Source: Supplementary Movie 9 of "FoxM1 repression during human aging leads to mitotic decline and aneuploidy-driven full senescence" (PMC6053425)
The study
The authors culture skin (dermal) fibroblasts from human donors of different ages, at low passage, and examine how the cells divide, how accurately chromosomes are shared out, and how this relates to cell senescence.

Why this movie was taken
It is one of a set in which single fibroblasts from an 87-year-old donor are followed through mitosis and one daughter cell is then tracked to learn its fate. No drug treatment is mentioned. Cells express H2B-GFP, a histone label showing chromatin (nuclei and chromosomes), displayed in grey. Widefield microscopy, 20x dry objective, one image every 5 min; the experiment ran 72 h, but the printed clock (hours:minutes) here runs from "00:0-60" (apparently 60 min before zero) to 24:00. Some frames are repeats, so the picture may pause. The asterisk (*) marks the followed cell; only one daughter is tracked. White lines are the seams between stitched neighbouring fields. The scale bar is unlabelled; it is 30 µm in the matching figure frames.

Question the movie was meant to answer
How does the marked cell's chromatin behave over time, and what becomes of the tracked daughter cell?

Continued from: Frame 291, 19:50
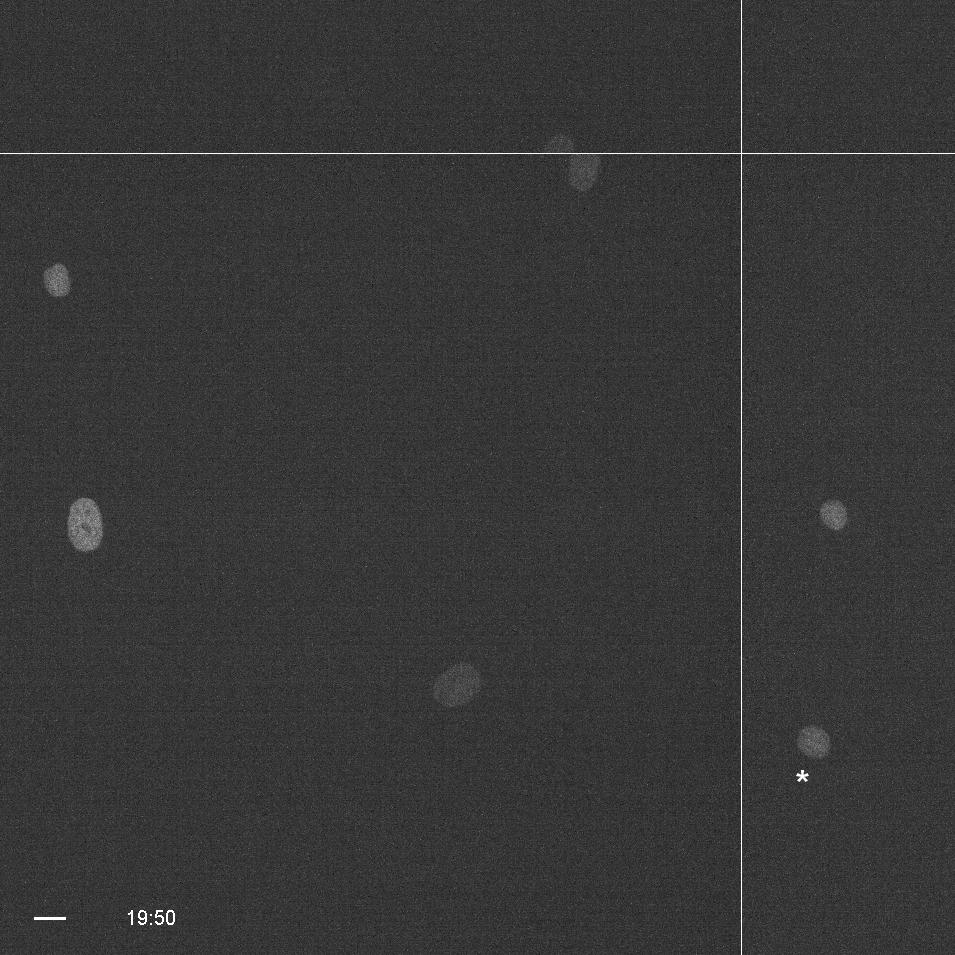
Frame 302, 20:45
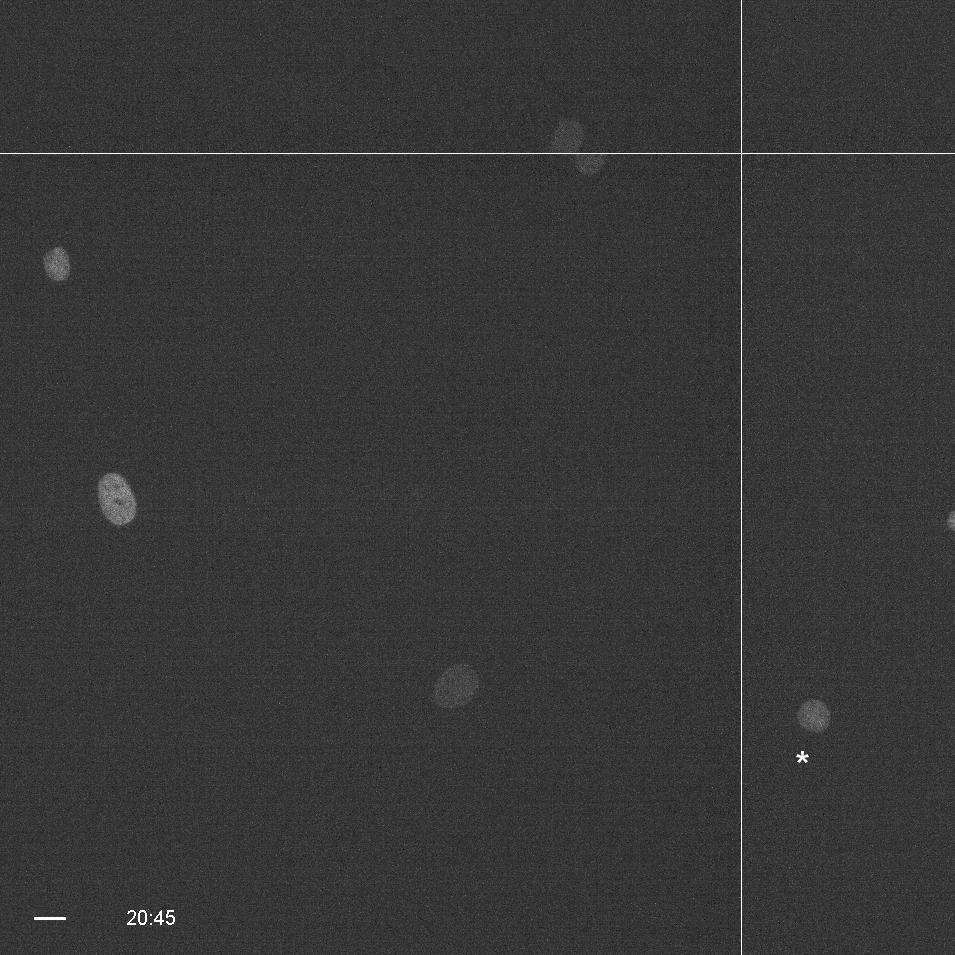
The tracked daughter stays in interphase and keeps creeping, moving about 0.8 of its nuclear length in 55 min at a slow, fairly even pace. It has not regained the sustained speed of its earlier run, but its rebuilt polarity still produces some traction.

The newly arrived small cell runs away instead. Its nucleus narrows along the path by 20:00, curves outward over about four of its lengths and is almost out of view by 20:45. Axial actomyosin tension during polarized migration probably stretches it, and its departure further weakens the attraction idea. The larger bright nucleus advances, hovers, then shifts about half a length within 5 min after 20:20 before continuing obliquely. This resembles its 14:00 jump and again suggests sudden adhesion release.

One copy of the upper dim nucleus becomes whole as the other is clipped, confirming overlap.

The tracked nucleus holds the large size it has reached, with no recondensation, fragmentation or micronucleus. Over 20 h after anaphase, late cycle (S or G2) and arrest would both look like this.

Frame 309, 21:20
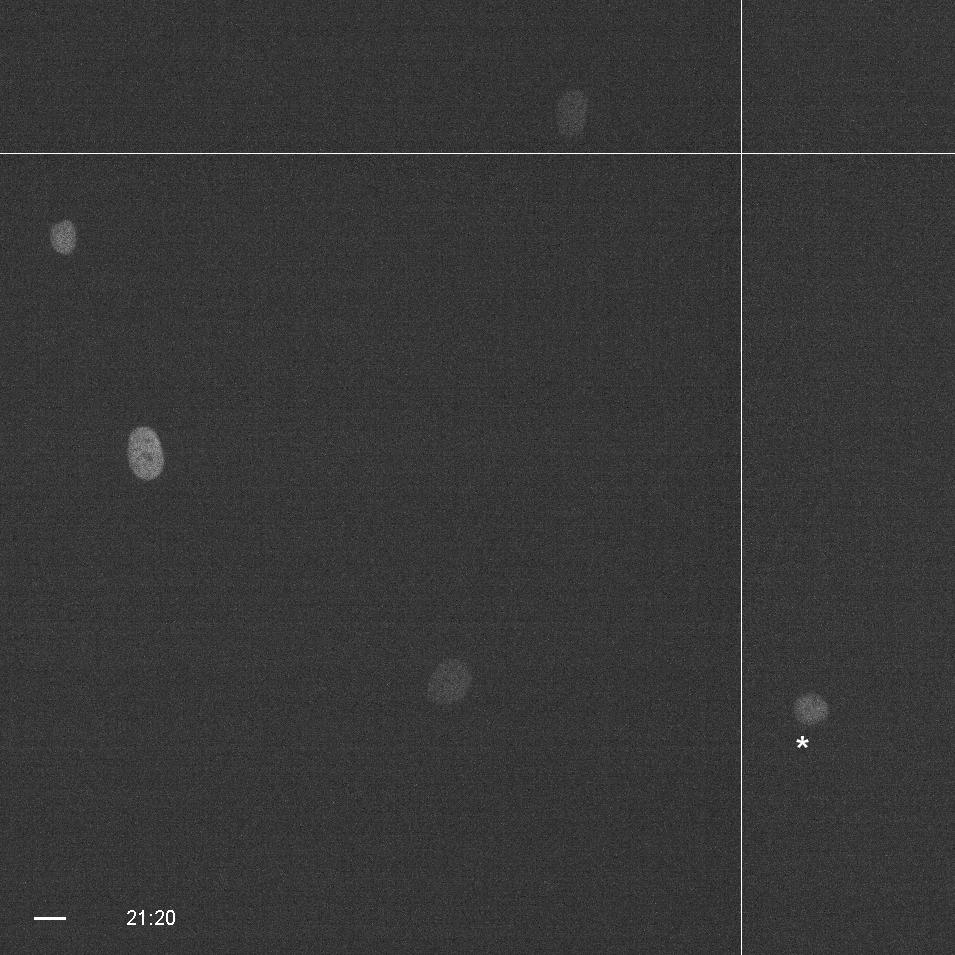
The tracked daughter stays in interphase and its creep weakens further. Its nucleus moves only about a quarter of its own length in 35 min, with no new heading, so its rebuilt polarity now gives very little net traction. Its outline becomes slightly less circular, too small a change to separate from a minor tilt.

The larger bright cell does the opposite, advancing about one nuclear length without pausing, so the adhesion-release jump suggested at 20:20 has been followed by steady migration. Its long axis rotates partly toward the path, probably as its cytoskeleton realigns. The possible sister moves about 0.8 of a length, and the upper dim nucleus about 0.6, clearing the seam as its second copy disappears. The newly arrived small cell has left the view. The tracked cell's slowness is therefore its own.

Its nucleus stays as large as its mother's was, with no recondensation or micronucleus. Nearly 21 h after anaphase it hasn't divided again, which allows S phase, G2 or arrest, and a long G1 less comfortably.

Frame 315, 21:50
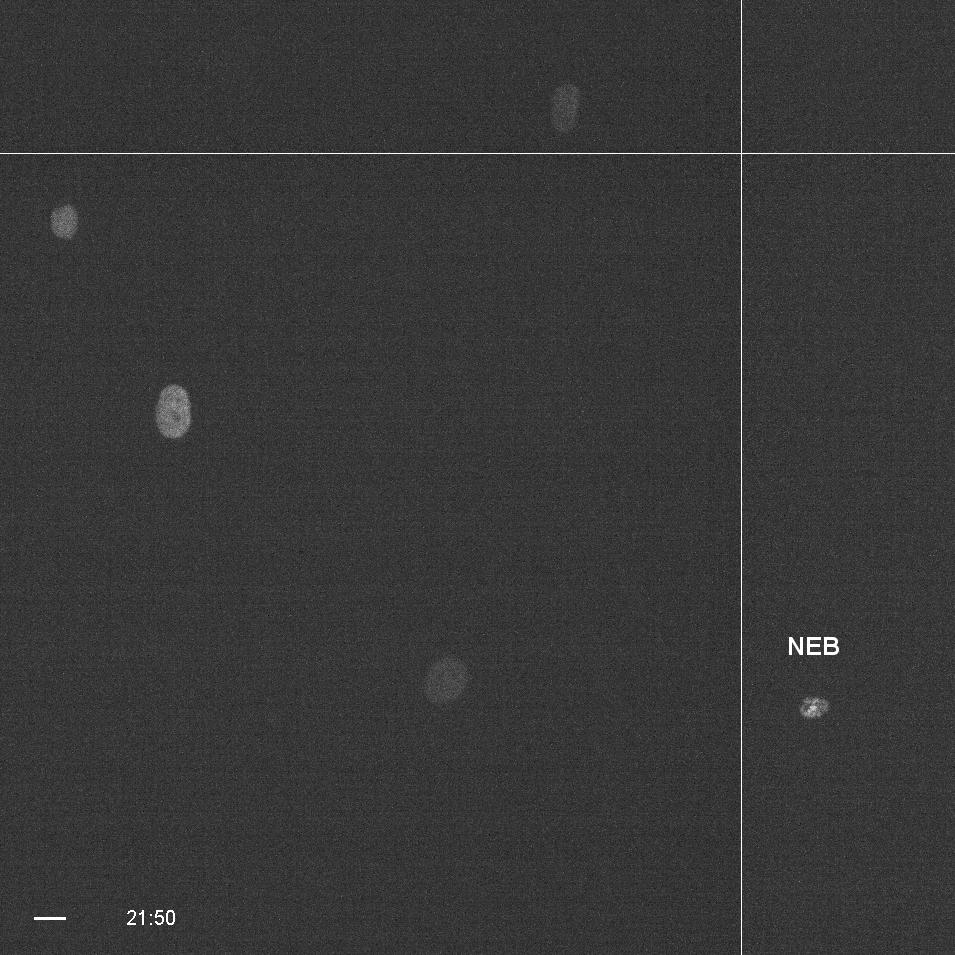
The tracked daughter has entered a second mitosis, about 21 h 20 min after its own anaphase. Its nucleus stays smooth until about 21:35, looks slightly smaller and brighter by 21:40-21:45, then collapses by 21:50 into a compact, clumpy cluster of H2B-GFP chromatin with dim gaps, labelled NEB. Condensin-driven compaction and cyclin B-CDK1 dismantling of the lamina probably underlie this, so chromosomes can now reach spindle microtubules.

The question of cycling or arrest is settled: this cell was cycling, and must almost certainly have replicated its DNA during the hours in which its nucleus slowly grew to its mother's size. The first division therefore left it able to proliferate, although mild aneuploidy isn't excluded. The last weakening of its creep may reflect adhesion loss in G2; in other cells, adhesion complex area falls through G2 and disassembly occurs several hours before mitosis [PMC6122981]. For this cell that is a guess.

The possible sister and the other cells remain in interphase, and the larger bright one travels nearly one nuclear length. No chromatin fragment is resolved beside the new chromosomes, but segregation is still to come.

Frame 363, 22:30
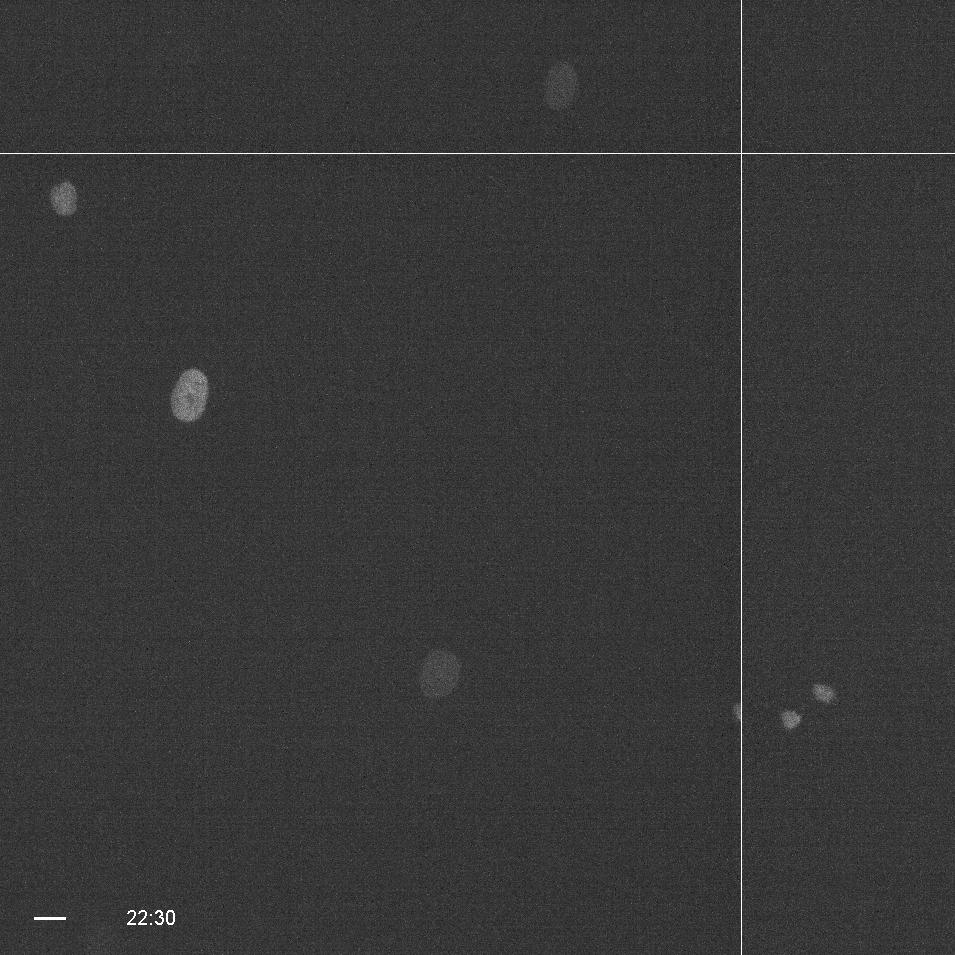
The tracked cell has completed chromosome segregation, and its two daughters are now leaving mitosis. After NEB its chromosomes congress quickly, forming a compact metaphase plate by 22:00-22:05 with no stray chromatin resolved beside it. Anaphase is labelled at 22:10, with H2B-GFP chromatin in two bright, compact, nearly parallel bars. About 20 min from NEB is slightly quicker than the roughly 30 min of the first division, so attachment and checkpoint silencing, presumably followed by separase cutting cohesin, again met no long delay. No bridge or lagging chromatin is resolved between the bars, and the sets carry nearly equal total signal, though losing or gaining one chromosome wouldn't show.

By 22:30 both masses are dimmer, wider and rounder, as expected when chromatin decondenses and envelopes re-form. The daughters are about twice as far apart and their axis has swung obliquely, probably through spindle elongation followed by respreading and cortical movement. The sliver at the seam is most likely one daughter duplicated by field overlap, not a micronucleus.

The possible sister remains in interphase. If it is the sister, the two cell cycles have become unequal, but its identity is unproven.

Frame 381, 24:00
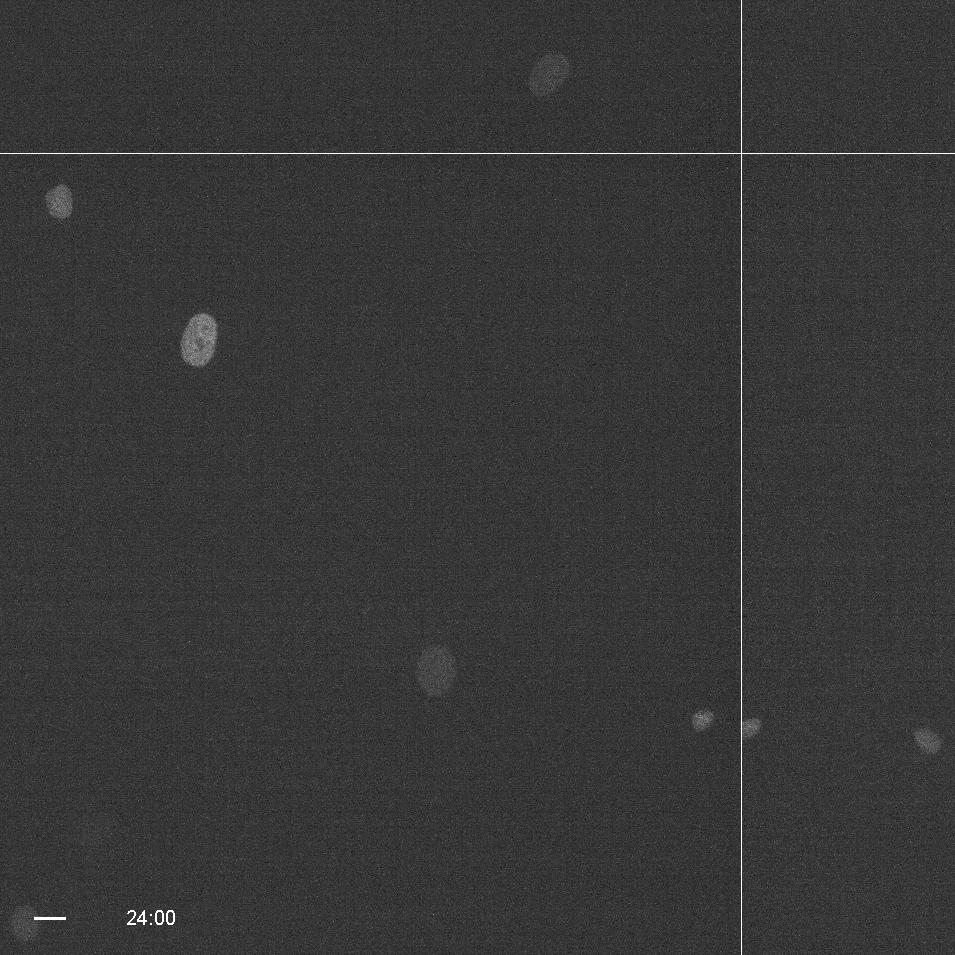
The granddaughters are moving from mitotic exit into early G1 and separating. Their nuclei stay close until about 23:00, then spread from under two to about seven nuclear lengths apart, fastest between 23:00 and 23:30. Unlike the sisters of the first division, they don't come back together in view. As each cell respreads and regains adhesion, protrusion probably pulls them in opposite directions, and the midbody link has presumably stretched or been cut. The far daughter covers most of the distance. Its nucleus ends about one and a half times the area of its sister's and dimmer, but their total H2B-GFP signals agree to within about a tenth. Faster decondensation and flattening therefore fit much better than a large excess of chromosomes. The near daughter is imaged twice at the seam, and no micronucleus is resolved.

The possible sister creeps out and back within one nuclear length, still in interphase; the larger bright cell advances about one length.

The followed daughter thus completed a full cycle, about 21 h 50 min from NEB to NEB, which rules out senescence for that cell. Whether its progeny will cycle or arrest is beyond this recording.

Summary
In these fibroblasts from an 87-year-old donor, chromatin condenses, the envelope breaks down, the spindle aligns and separates the chromosomes, and daughters rebuild nuclei before cycling again. H2B-GFP shows only the chromatin; spindle, checkpoint and adhesion steps are inferred. The marked cell reached NEB at 0:00, a metaphase bar by 00:25 and anaphase at 00:30. By 03:05 the tracked daughter had a small, rounded interphase nucleus. It migrated in bursts until about 06:55, made a long directed run until about 12:20, turning within it as it passed a very faint cell, then slowed. It turned again after 18:10 without regaining its speed.

Its nucleus enlarged for most of interphase, reaching about twice its 03:05 area by 15:40 and two and a half times by 19:50, which matched its mother's. This probably reflects growth through G1, S and G2, with some flattening. The daughter reached NEB at 21:50 and anaphase at 22:10. By 24:00 its own daughters had separated into small, early interphase nuclei.

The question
The movie answers the fate question clearly for this cell: the tracked daughter stayed in interphase for about 21 h, then divided into two. NEB at 21:50, anaphase at 22:10 and paired nuclei at 22:30 and 24:00 show that it was not senescent.

Its chromatin behaviour is answered partly. The anaphases at 00:30 and 22:10 show no resolved bridge or laggard, the sets carry nearly equal signal, and no micronucleus is seen in the interphase between. The same kind of recording does resolve micronuclei in a companion movie of a mis-segregating cell, although that cell is brighter, so the absence here means something. However, 5-min sampling and a 20x dry objective could still miss brief or small errors, and H2B-GFP cannot count chromosomes. A nucleus that is probably the first sister re-enters where she left and is still undivided at 24:00, but its identity is unproven. The granddaughters' fate lies beyond the recording, and one lineage cannot represent the donor.

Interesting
First, nuclear growth alone does not reveal fate. In a companion movie, a daughter that stopped cycling also more than doubled its nuclear area, but more slowly, and was still short of its mother's size after about 60 h; here that took about 20 h. With one cell each this may be chance. Nuclear area curves for many daughters, with PCNA or p21 reporters, would test whether growth rate predicts cycling. The two dim, larger nuclei, undivided for the whole 25 h, could be slow-cycling, quiescent or senescent.

Second, the tracked cell's migration drops about nine hours before NEB, long before condensation. In other cells, adhesion complex area rises from G1 to S and falls in G2 [PMC6122981], so slowing could accompany S-phase adhesion, or be chance; confidence is low with one cell. FUCCI or PCNA imaging with a paxillin marker, across many cells, would show whether slowing follows cycle phase.

Third, the granddaughters separate unequally, and at 24:00 the far nucleus is about one and a half times larger and dimmer. Their total signals agree to within about a tenth, so unequal spreading and decondensation is more likely than grossly unequal chromosome content, though a single chromosome would not show. Confocal volumes with a cell-edge marker, then FISH, would test this.

